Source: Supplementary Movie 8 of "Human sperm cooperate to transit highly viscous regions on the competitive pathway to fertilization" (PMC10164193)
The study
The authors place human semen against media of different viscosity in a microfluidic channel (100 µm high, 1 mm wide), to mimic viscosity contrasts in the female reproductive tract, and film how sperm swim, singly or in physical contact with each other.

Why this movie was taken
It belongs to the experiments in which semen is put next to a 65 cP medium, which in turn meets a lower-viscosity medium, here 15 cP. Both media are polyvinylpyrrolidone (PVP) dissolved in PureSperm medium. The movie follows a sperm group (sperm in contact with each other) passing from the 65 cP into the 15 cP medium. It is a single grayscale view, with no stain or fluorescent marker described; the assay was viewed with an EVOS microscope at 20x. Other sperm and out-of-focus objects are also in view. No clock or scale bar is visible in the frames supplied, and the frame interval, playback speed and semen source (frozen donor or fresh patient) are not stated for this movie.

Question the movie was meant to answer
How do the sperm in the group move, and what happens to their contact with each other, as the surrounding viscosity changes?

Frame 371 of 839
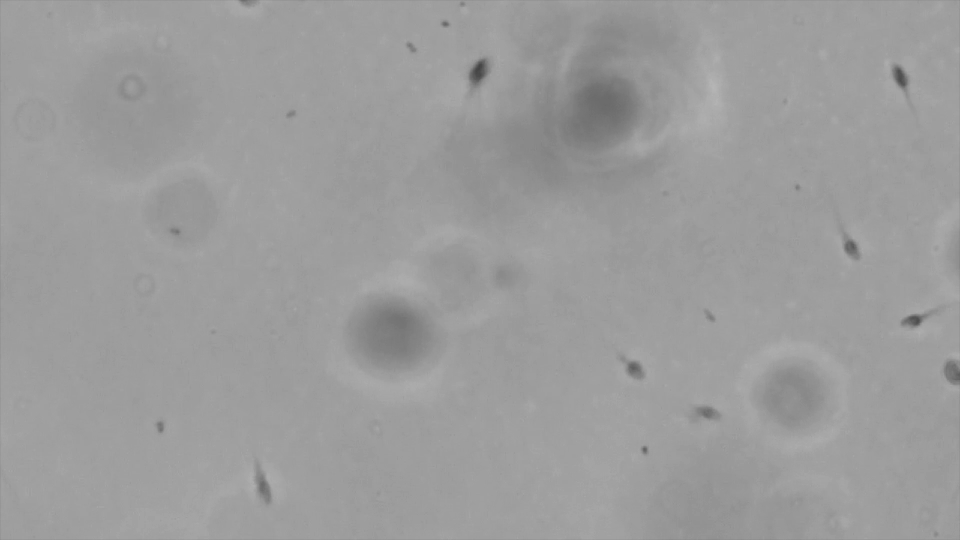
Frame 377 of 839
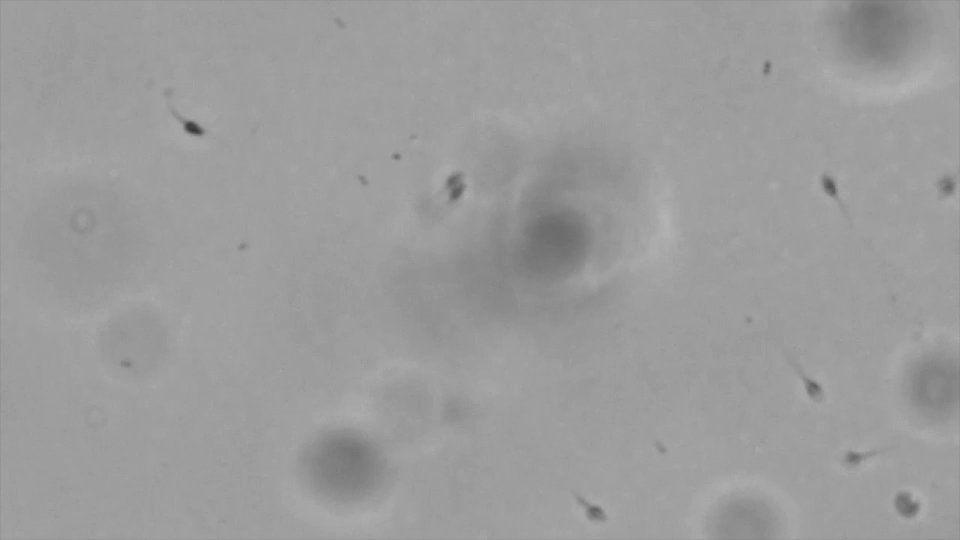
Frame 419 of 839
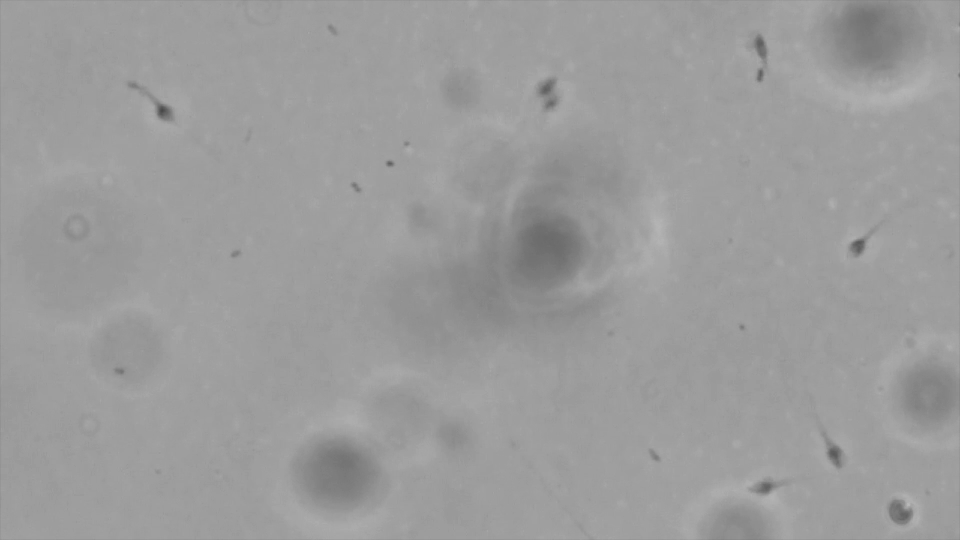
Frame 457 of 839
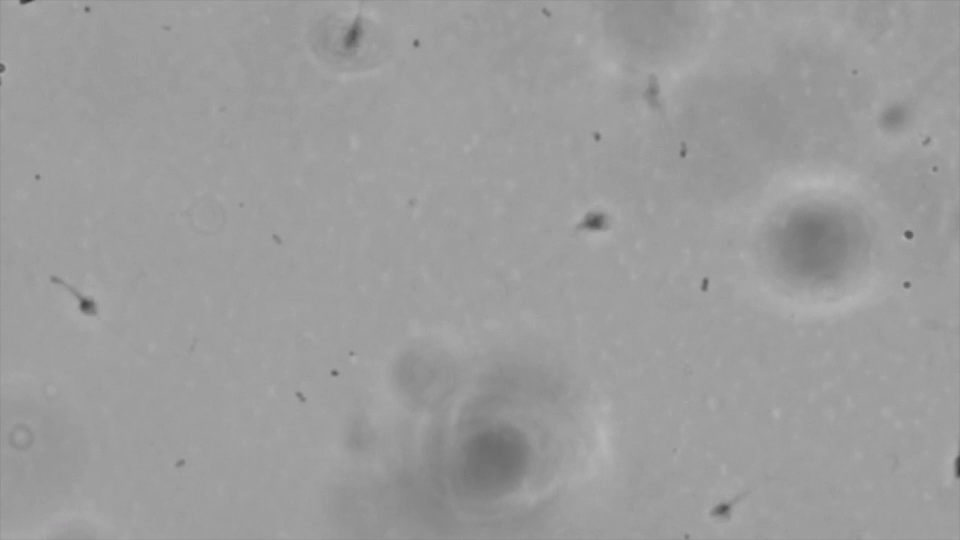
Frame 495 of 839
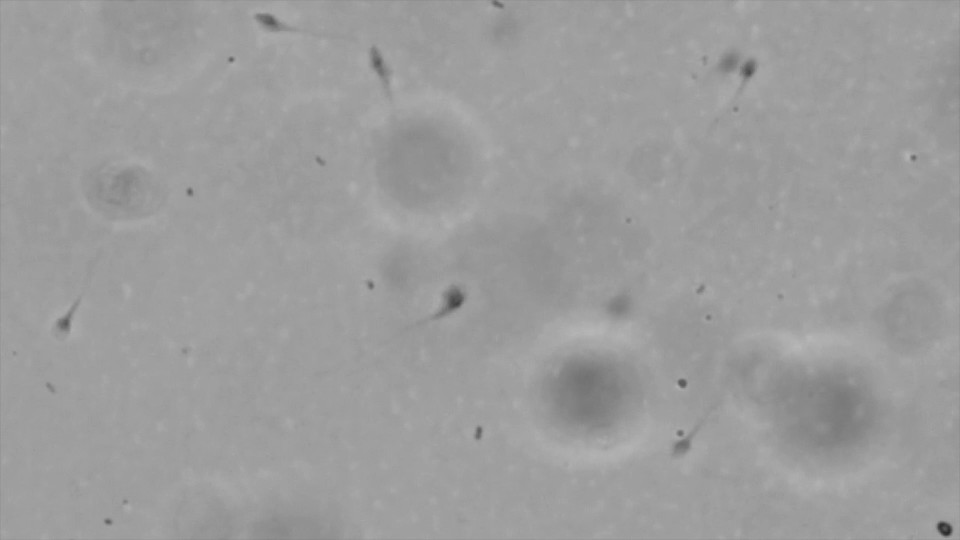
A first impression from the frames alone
The pair turns once, by roughly 30 degrees, while it speeds up, and then holds the new heading. Seen in frames: against stationary debris the pair advances steeply across the field for the first ~370 frames (about 60-70 degrees from the field's long axis). It swings to about 40-45 degrees at 377-419 and to about 30-35 degrees by 431-457. It then stays near that heading, with wobble, to 839. The turn overlaps the stretch of roughly 40% faster swimming (377-457). The earlier notes treated bending and speed separately. Inference: a single reorientation with a speed-up is what an oblique crossing into lower drag could produce, because unequal drag across the body or along the flagella turns the swimmer (a refraction-like event). This makes about 371-455 the best candidate for the 65 to 15 cP transition. Alternatives are deflection by the nearby body, or a spontaneous change in flagellar asymmetry. The later fall in speed weakens the viscosity reading.

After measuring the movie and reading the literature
A sperm pair turns once while speeding up
One pair of attached human sperm turned by about 28 degrees while swimming roughly 40% faster for a while, then kept roughly the new direction, but the film does not show that thinner fluid caused the turn.

The decisive test, a mapped boundary with many pairs crossing at different angles, cannot be run on this movie. What follows concerns one pair and one turn.

The camera was repeatedly moved to follow the pair, so I measured its path against stationary debris and checked its identity by crops. The first reader's description holds. The pair advanced at about 63 degrees to the long axis, swung to about 42 in frames 377-419 and 37 in 431-457, and then wobbled around 33-36. The best single bend is at 366, with near-equal fits from 338 to 394. It is not proven sharp: a smooth fourth-degree curve fits better than one bend, though worse than two. Speed rose from 2.4 to 3.5 pixels per frame during 371-457, then fell to 2.9.

The viscosity reading is undecided. Fig. 1d suggests about a 1.75-fold speed gain for groups between 65 and 15 cP, but only about 1.2-fold persisted. Progressive single sperm in view were no faster afterwards (25 tracks before, 24 after, p=0.49), but that comparison would miss a 1.3-fold rise more than a third of the time. The rolling rhythm was too weak to help.

Other pairs cut both ways. In Movie 10 the pair turned about 40 degrees before the authors' label of entry and without speeding up. In Movie 9, where the two media have matched nominal viscosity, the pair's heading differed by about 20-25 degrees between media. So such turns need no fall in viscosity. Yet all 3 crossing pairs tracked turned, while the 2 groups in uniform medium, in short films, stayed nearly straight, and none of 17 single-sperm tracks in Movie 8 turned as far. An interface effect of some kind is therefore not excluded.

Ordinary wandering remains my leading explanation at about one half. A random-walk model estimated from this track produces so clean and large a step in 20% of simulations, but a stationary fluctuation never does. The pair also curves past a large out-of-focus body, closest at about 101 pixels at frame 401; steering by it or by local flow cannot be separated from the other causes.

The paper describes this movie for contact, rolling and yaw; its setup figure places the interface at the channel entrance, but not within the film. The nearest opened work is theory for model swimmers and an algal experiment. What is new is only a heading and speed record for one pair: the turn is seen, its cause is untested.

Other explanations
1. Turn caused by crossing 65 to 15 cP (about 0.2). For: the movie is described as containing the crossing; turn and burst coincide; speed stays about 20% up; 3 of 3 crossing pairs turned. Against: Movie 9's turn has matched viscosity and Movie 10's precedes its label without a speed-up; most of the burst fades within about 100 frames; Fig. 1d reads about 6.5 to 11.5 um/s for groups (x1.75, my reading), against x1.2 sustained; progressive single sperm (over 1 px/frame) were no faster after 371: median 2.47 (25 tracks) before, 2.03 (24 tracks) after, p=0.49, ratio 0.88 (95% 0.64-1.25). That test has only 62% power for a 1.3-fold rise, so it weakens but cannot exclude one. Head darkness/width rhythms showed no clear step, but were weak and not validated.
2. Steering by the nearby out-of-focus body or flow round it (about 0.2). For: distance falls from 206 px (321) to a minimum of 101 (401), and the path bends round it. Against: the body is out of the focal plane and the heading persists long after; in Movie 3 a group passes across a similar body nearly straight, by eye.
3. Stage, drift or splice artefact (about 0.05). Against: the new heading is present inside still segment 377-419 and debris residuals are zero.
Other causes about 0.05.

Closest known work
PMC9834246 (opened, passages): nearest. Theory for squirmers crossing viscosity steps, with a Snell-like turn toward lower viscosity. Same: a lasting turn on crossing. Differs: spheres, small viscosity changes, no sperm; untestable here without the interface normal.
PMC7801662 (opened, passages): Chlamydomonas angles at a known interface; scatter from low to high viscosity, and cross from high to low. Differs: a puller alga, many tracks.
PMC10164193 (source, opened): same movie, reporting contact, rolling and yaw, not heading.
Left as new: only a measured heading and speed record of one pair. Three searches gave no paper on sperm-group heading at a viscosity step.

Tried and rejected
Linear heading drift: poorer than a step, not decisively (R2 0.62 against 0.71). Smooth curve: degree 2-3 worse than one knot; degree 4 better than one knot, so not rejected against it; two knots better still. Stage artefact: rejected by debris checks. Identity swap: rejected by eye and crops. Single-sperm speed as a viscosity marker: no rise, but only 62% power for a 1.3-fold change. Head-roll rhythm: inconclusive. My earlier statement that Movie 9 shows no comparable turn was corrected after tracking its PVP stretch. A check partly failed and a check gave no output.

